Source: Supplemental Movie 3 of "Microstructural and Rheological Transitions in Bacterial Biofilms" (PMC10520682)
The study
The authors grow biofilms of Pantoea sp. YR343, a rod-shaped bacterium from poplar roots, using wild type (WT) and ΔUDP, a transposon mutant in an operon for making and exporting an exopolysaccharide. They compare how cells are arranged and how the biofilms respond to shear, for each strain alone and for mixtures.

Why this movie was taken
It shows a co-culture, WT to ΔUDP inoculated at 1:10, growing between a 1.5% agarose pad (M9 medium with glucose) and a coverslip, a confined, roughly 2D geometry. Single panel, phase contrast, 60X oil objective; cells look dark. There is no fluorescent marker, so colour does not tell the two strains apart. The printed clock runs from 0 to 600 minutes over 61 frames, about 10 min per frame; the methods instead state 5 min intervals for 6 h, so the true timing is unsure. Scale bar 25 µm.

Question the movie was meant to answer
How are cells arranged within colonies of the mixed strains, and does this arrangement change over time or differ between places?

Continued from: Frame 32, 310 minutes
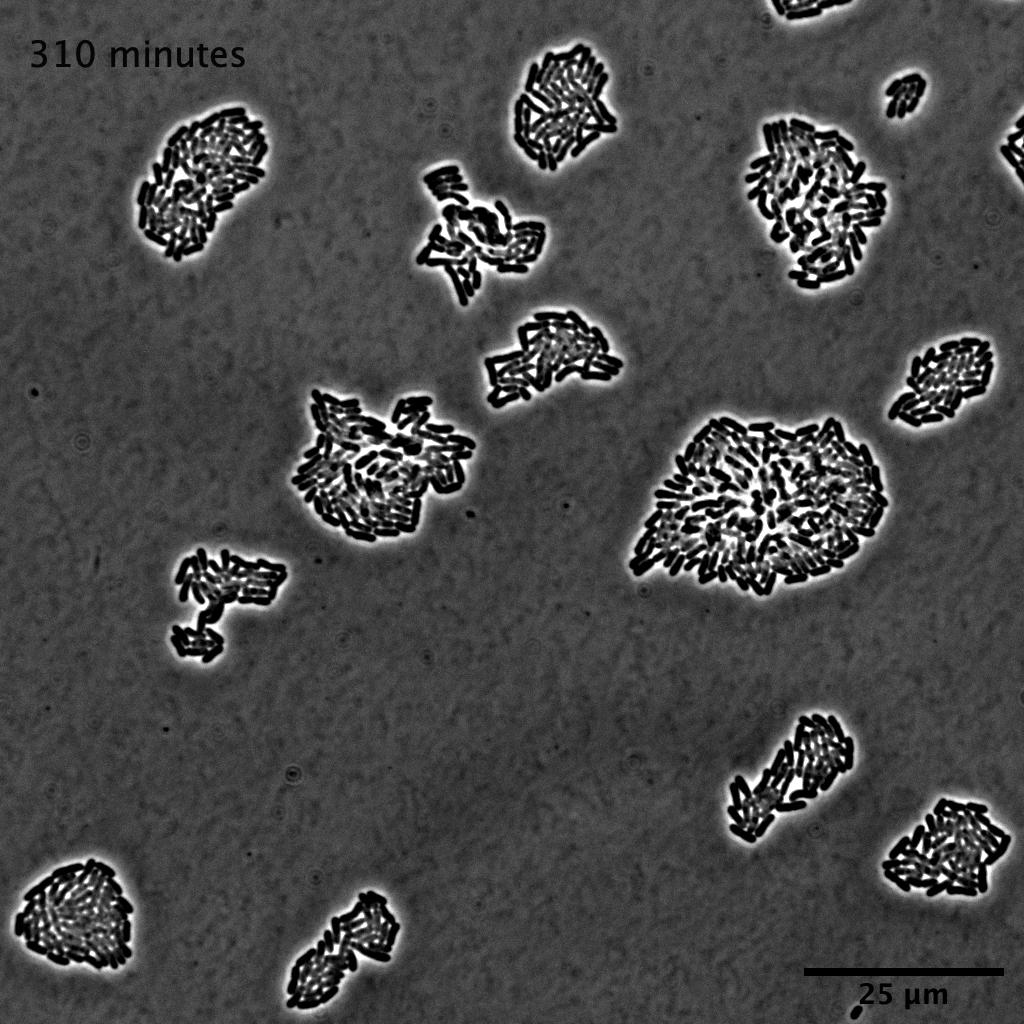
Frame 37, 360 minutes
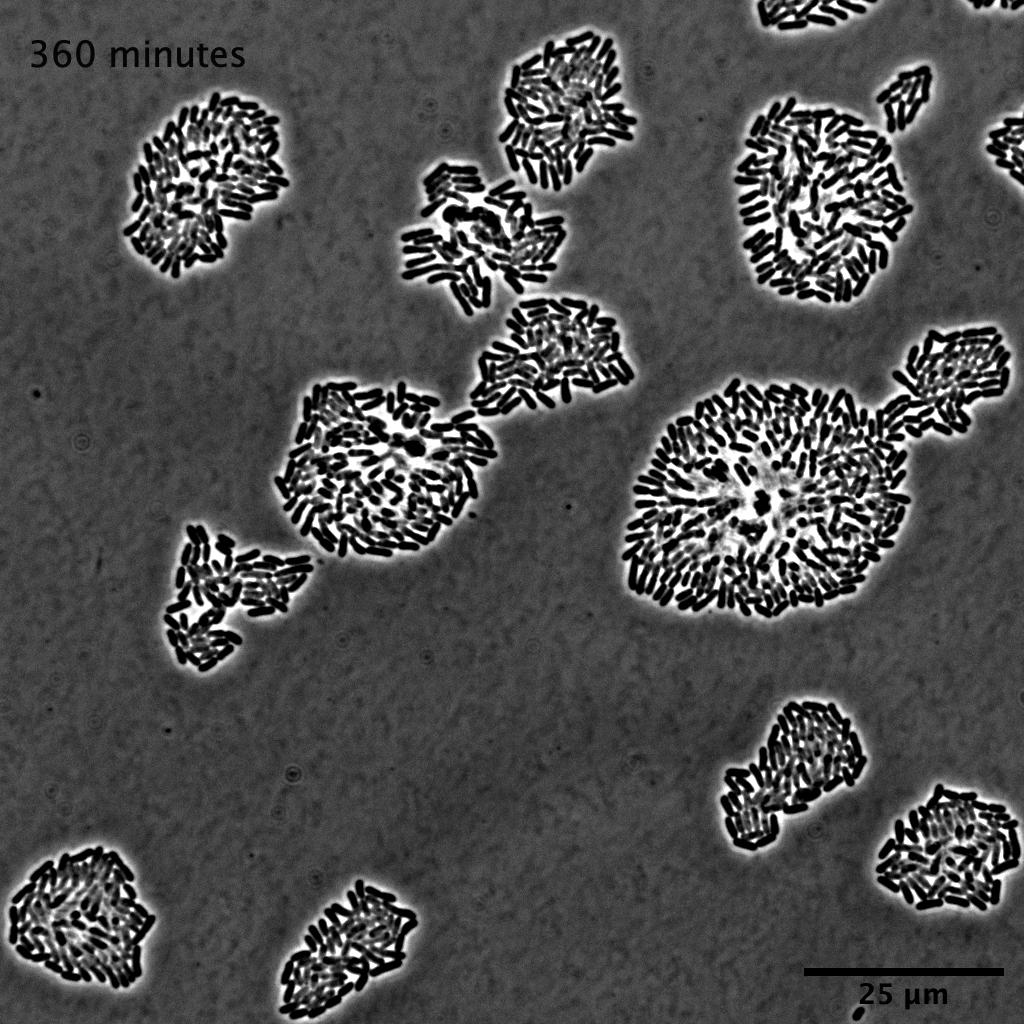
The largest colonies are turning their rims outward. In the large cluster, which grows by roughly half, the upper-edge rods swing from edge-parallel to outward-pointing and the lower-left wedge is absorbed, leaving a rounder aster. The upper-right oval follows, most clearly along its left rim. More dot-like cells now sit in the large cluster's pale core, so some rods are probably tilting upright or overlapping as pressure builds. In *Vibrio cholerae* biofilms, upright cores can help orient surrounding rods radially; that is only a possibility here, because gaps and focus also affect the core's appearance.

Smaller colonies trend the same way later: dots appear inside the lower-left colony and part of its rim loosens, so the compactness noted earlier was at least partly a matter of stage. The left chain's lower lobe folds up against its partner, largely closing the waist. Neighbouring colonies begin to meet, as the right-hand raft extends a row into the large cluster's rim, so different founding lineages can now press on each other. Strain remains unassignable.

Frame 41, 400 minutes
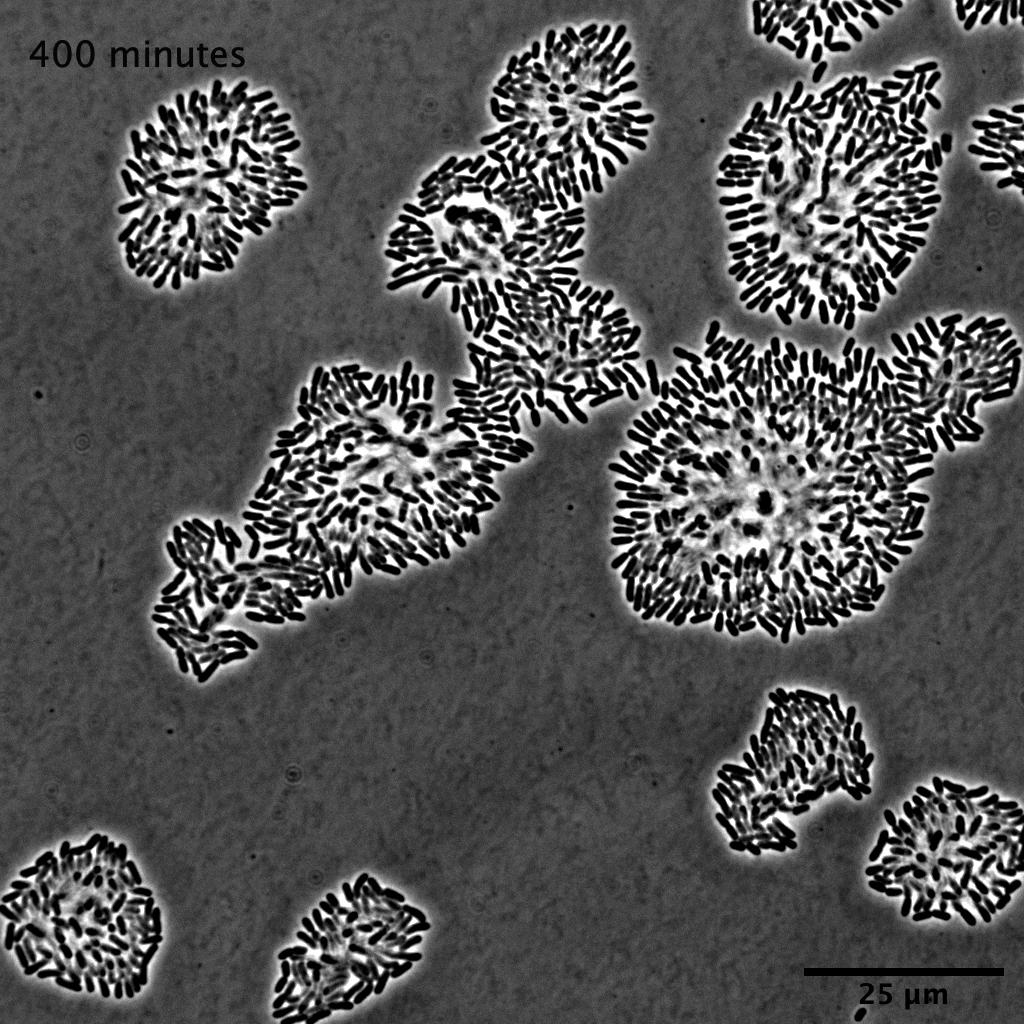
Growing colonies are fusing while their rims splay into outward-pointing rods. The raft below the splayed group touches the colony left of centre at about 360 minutes. By 370–380 the left chain joins that same colony, the late-starting cell's progeny run into the upper-right oval, and the top group, splayed group and raft link up into one continuous patch; the raft reaches the large cluster by the end. At these fronts the meeting rods interlock, but without a marker the movie cannot show whether lineages mix.

The upper-left colony turns into an aster mostly within about 20 minutes, and the top group does much the same. Dots multiply in several interiors, and blurred, overlapping shapes thicken in the large cores, so growth is probably spilling out of the first layer. A few rods at the rims now stand free, suggesting weak cohesion there.

The lower-left colony, similar in size to the top group, stays compact with edge-parallel rods along its upper and left rim, although rods along its lower rim already point outward. The lower-right colony that grew from a chain also stays compact. Stage or size alone, as the last note leaned toward, therefore explains this poorly; founding geometry, local adhesion or strain remain possible.

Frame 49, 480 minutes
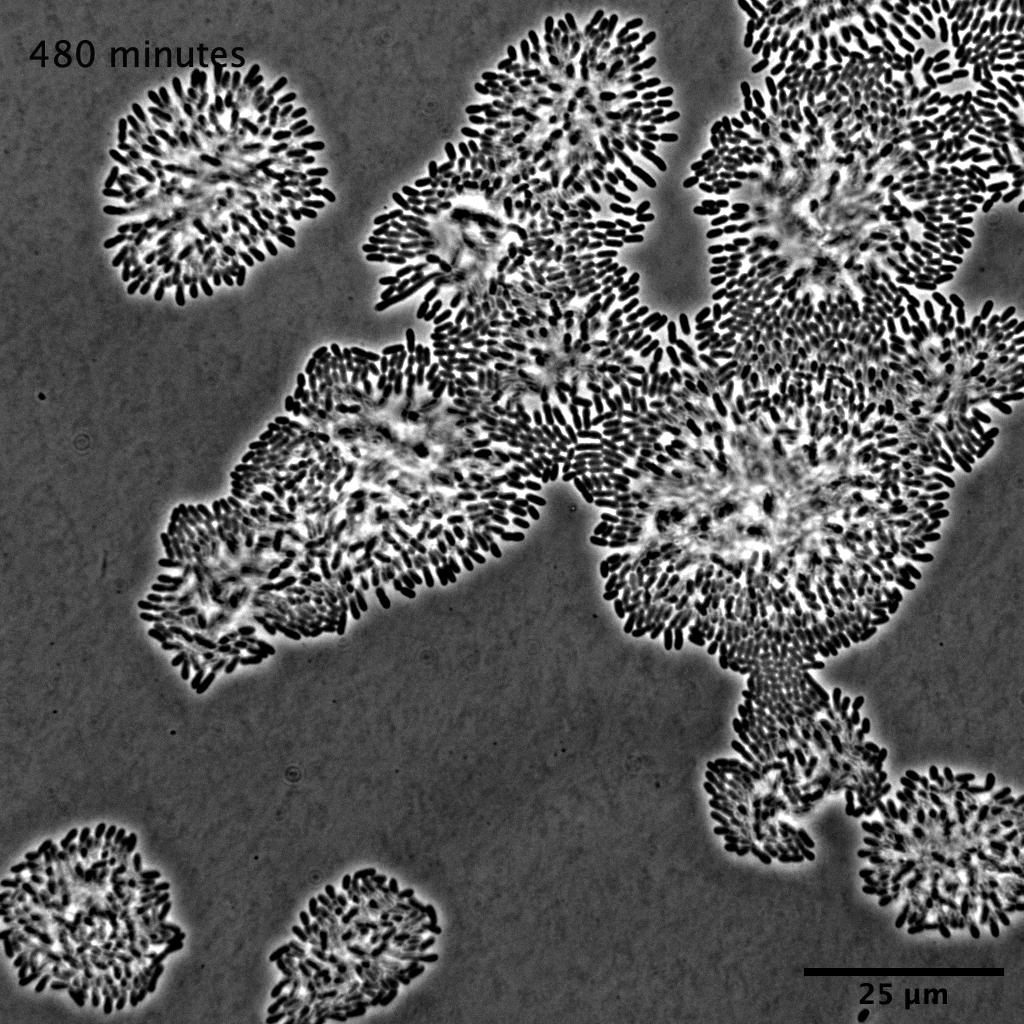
Fusing colonies are now blocking each other's outward flow, and their collision zones become the most tightly packed places. The upper-right oval meets the large cluster within about the first 20 minutes, and their opposing rims interlock as recognisable rods; two colonies entering from outside the field also run into the oval by about 420–440. Between 450 and 470 minutes the seam with the large cluster turns into a dense mosaic of short, dot-like profiles. The lower-right colony touches the large cluster near 440 minutes, and a similarly packed neck follows. Trapped growth is probably tipping rods toward upright, so they are seen end-on; smaller cells from local nutrient depletion, or contrast lost in close packing, could also contribute.

Free rims mostly keep outward-pointing rods, so arrangement now differs between edge and seam. Isolated colonies gain only about 20–35% in area in 80 minutes, against about 2.5-fold in the same time early on, which fits growth diverted out of plane or slowing. The lower-left colony's upper rim now turns outward too, so its compactness was at least partly a delay. Strain remains unassignable.

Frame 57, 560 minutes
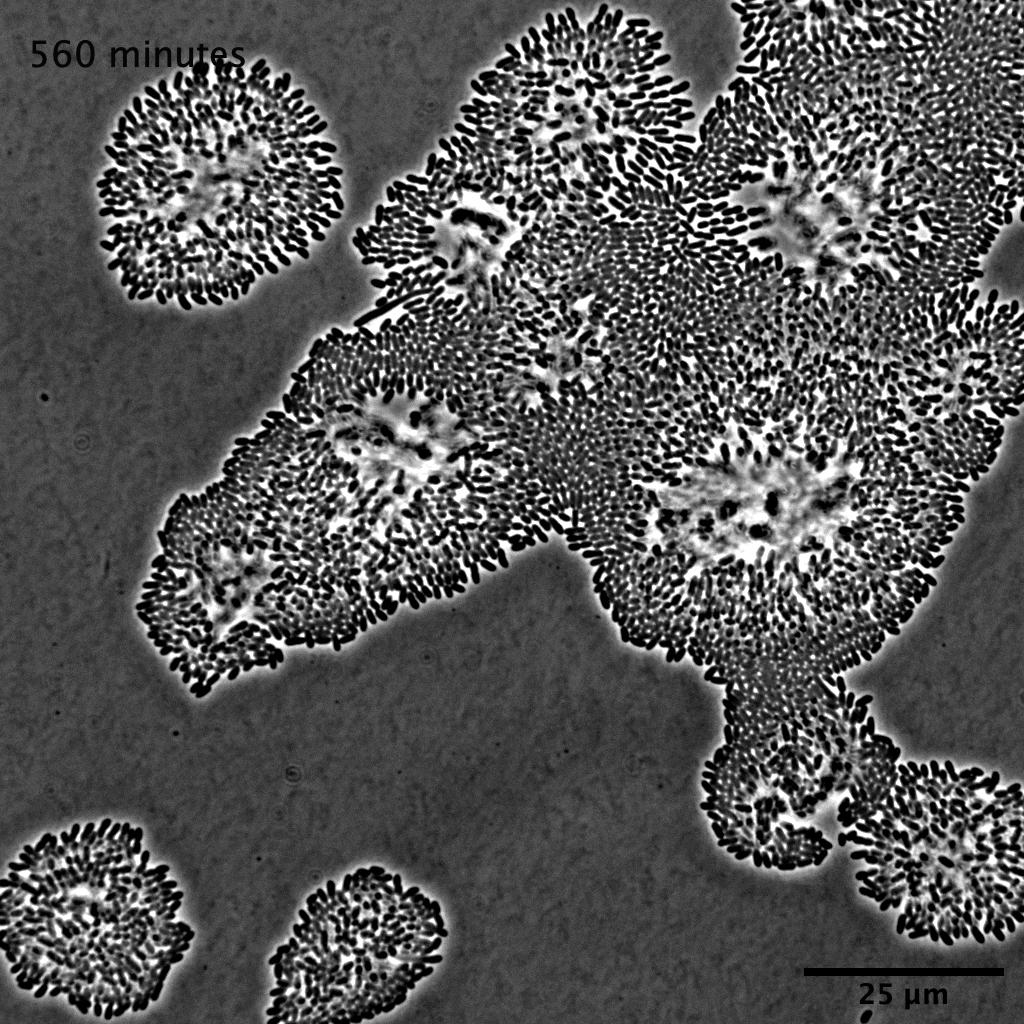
The merging colonies are converting their first layer from outward-pointing rods into a packed mosaic of short, dot-like profiles, mostly where they cannot expand. The seam left of the large cluster converts by about 510–520 minutes, and parts of the left colony's free upper rim change over the same period, so the earlier edge-versus-seam contrast was too strict. The channel between the central colonies and the upper-right oval is a remnant at 540 and closes by 550; rods on its central side already show short profiles, while those at its upper end still lie long. In the tightest seam profiles reach about 1 µm, close to a rod's width, which suggests many rods tip upright, though close packing lowers contrast.

Tipping is probably not the whole cause. On the free rim of the isolated upper-left colony, rods that still lie flat and point outward become shorter or visibly constricted late in the interval, so division may be outpacing elongation as growth slows. Smaller cells could then add to the mosaic.

Pale, blurred cores shrink to sharper islands edged by inward-reaching rods, probably where cells overlap or sit out of focus. The upper-left colony keeps its outward-pointing rim but widens by only about 7%. Growth is slowing or turning vertical; one plane cannot distinguish these, nor can strain be assigned.

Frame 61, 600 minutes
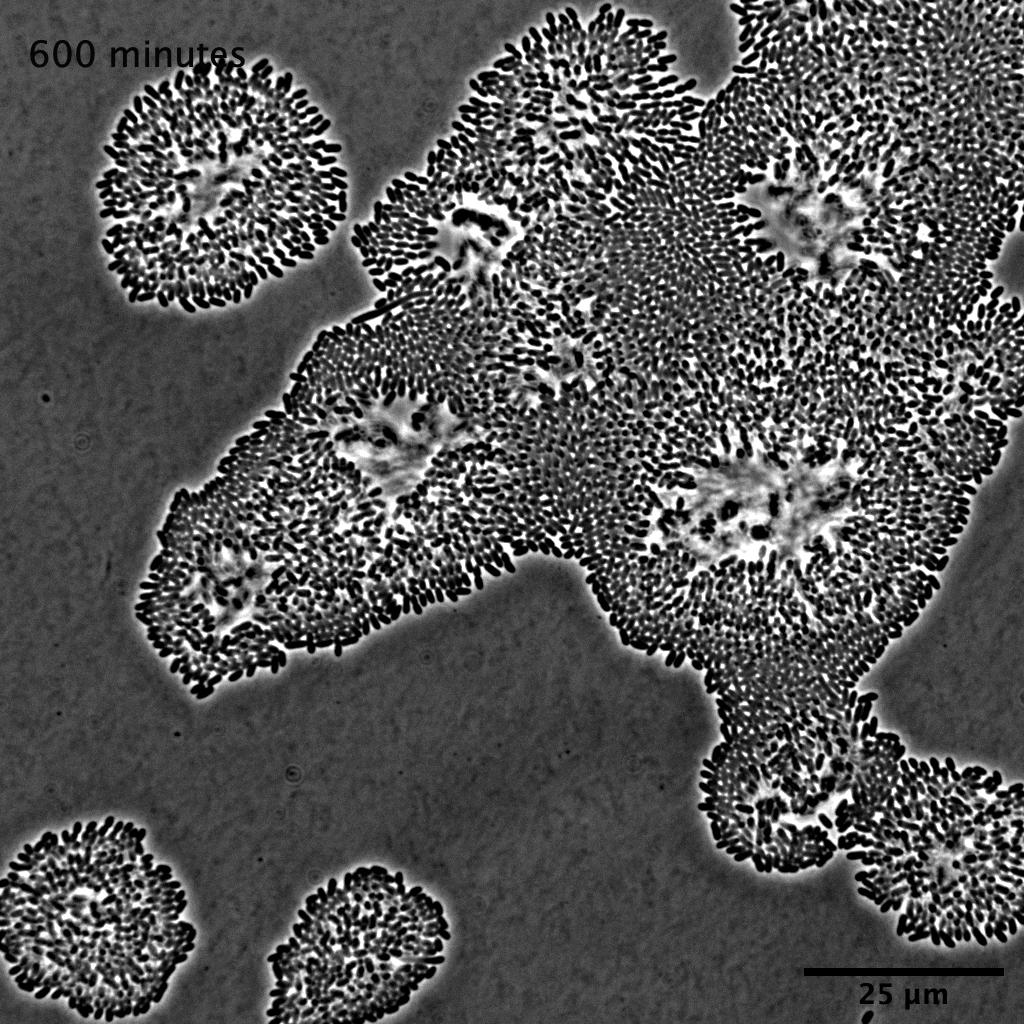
The merged colonies are still packing inward but hardly spreading, so new biomass is probably going into gaps and out of plane. The seam between the top group and the upper-right oval converts now: long rods that pointed into it at 560 are mostly replaced by 580–600 by the short-profile mosaic. The sharp notch below the central seam fills to a shallow curve, and the slit beside the lower neck closes. Short profiles replace long ones without a comparable outward advance, consistent with tipping toward upright.

Isolated colonies widen only about 2%, far below early growth, and their cells change too. The upper-left colony keeps its outward-pointing rim, but the few rim rods that can be measured are about 2 µm long, against about 2.5 µm at 480–520, and most of its interior is now short profiles around a small pale core. With no seam blocking it, this points to cells dividing smaller as growth slows, beside any tipping; crowding, nutrient limitation and vertical growth all remain possible. One filament about 10 µm long beside the splayed group stays undivided, so division is not uniform.

Overall, the arrangement passes from side-by-side rafts to asters, then to mosaics strongest at blocked seams. It varies with time and place, but whether WT and ΔUDP differ cannot be answered without a strain marker.

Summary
Rod-shaped *Pantoea* cells grow and divide in a thin gap, and pushing, friction and contact set their packing. From 0 to about 70 minutes, daughters pivot at their young junctions and fold into side-by-side pairs and rows; in *E. coli* and *Pseudomonas*, uneven adhesion at the poles drives such rearrangements (PMC5856753). Until about 230 minutes almost all colonies double just over every 60 minutes (printed clock; just over 30 if the methods' interval is right), forming rafts and compact patches, with some chains folding late. From about 310 minutes the largest colonies, and by 400 many others, turn rim rods from edge-parallel to outward-pointing, forming asters around pale cores where cells probably overlap or tilt. Around 350–480 minutes colonies meet and block each other's expansion. From about 450 minutes, seams convert to dense mosaics of short profiles, probably rods tipping upright together with cells becoming shorter. By 600 minutes the merged colonies fill notches but barely spread, and isolated ones nearly stop widening, through vertical growth, nutrient limitation or both.

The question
The movie answers this partly. Arrangement clearly changes with time: folded pairs (50 minutes), rafts and edge-parallel rims (230), asters (400), then mosaics (480–600). It also differs between places: at 600 minutes blocked seams are mosaics, while the isolated upper-left colony keeps an outward-pointing rim; cores differ from rims in both. The contrast is not strict, since mosaic also reaches some free edges and rods shorten even in the isolated colony. Colonies differed too: the lower-left one kept part of its rim edge-parallel at 400 minutes, but turned outward later. What WT and ΔUDP each contribute is not answered: the strains are unmarked, the colonies grow at nearly the same early rate, and most probably contain few founding lineages. The paper's two other movies, probably the strains grown alone but not identified here, differ sharply: Movie 2 has nearly gap-free sheets without asters, Movie 1 has loose colonies with outward-pointing rims and blurred cores. The asters here resemble Movie 1, but that alone cannot assign a strain.

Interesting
1. Rods at blocked seams become short profiles within about 20–40 minutes, in the tightest seam about as short as a rod is wide. Lateral compression may tip them upright and start a second layer. I am fairly confident of the timing, moderately of the tipping; rods on a free rim also shorten late, so smaller cells probably contribute. Test with membrane-dye confocal stacks, varying pad stiffness.

2. Rims switch from edge-parallel to outward-pointing, at different times in different colonies. Interior outflow, tilted cores, weakening side adhesion or accumulating matrix could cause it. In confined *Vibrio cholerae* biofilms an upright core drives radial order, which is lost without exopolysaccharide or surface-adhesion proteins (PMC8599862), so ΔUDP might form weaker asters. The switch is clear; its cause is a guess. Test by tracking cell orientation and velocity in tagged WT-only, ΔUDP-only and mixed colonies, with a polysaccharide stain.

3. Growth starts unevenly: the upper-right single cell grows from early on but slowly and divides only at about 200 minutes, whereas the bottom one shows no growth through 600 minutes. Delayed starters could change which lineages hold space at merger. The delay is clear from one cell; whether the bottom cell is dormant or dead is unknown. Test with a viability dye, fresh medium and many single-cell lag times per tagged strain.

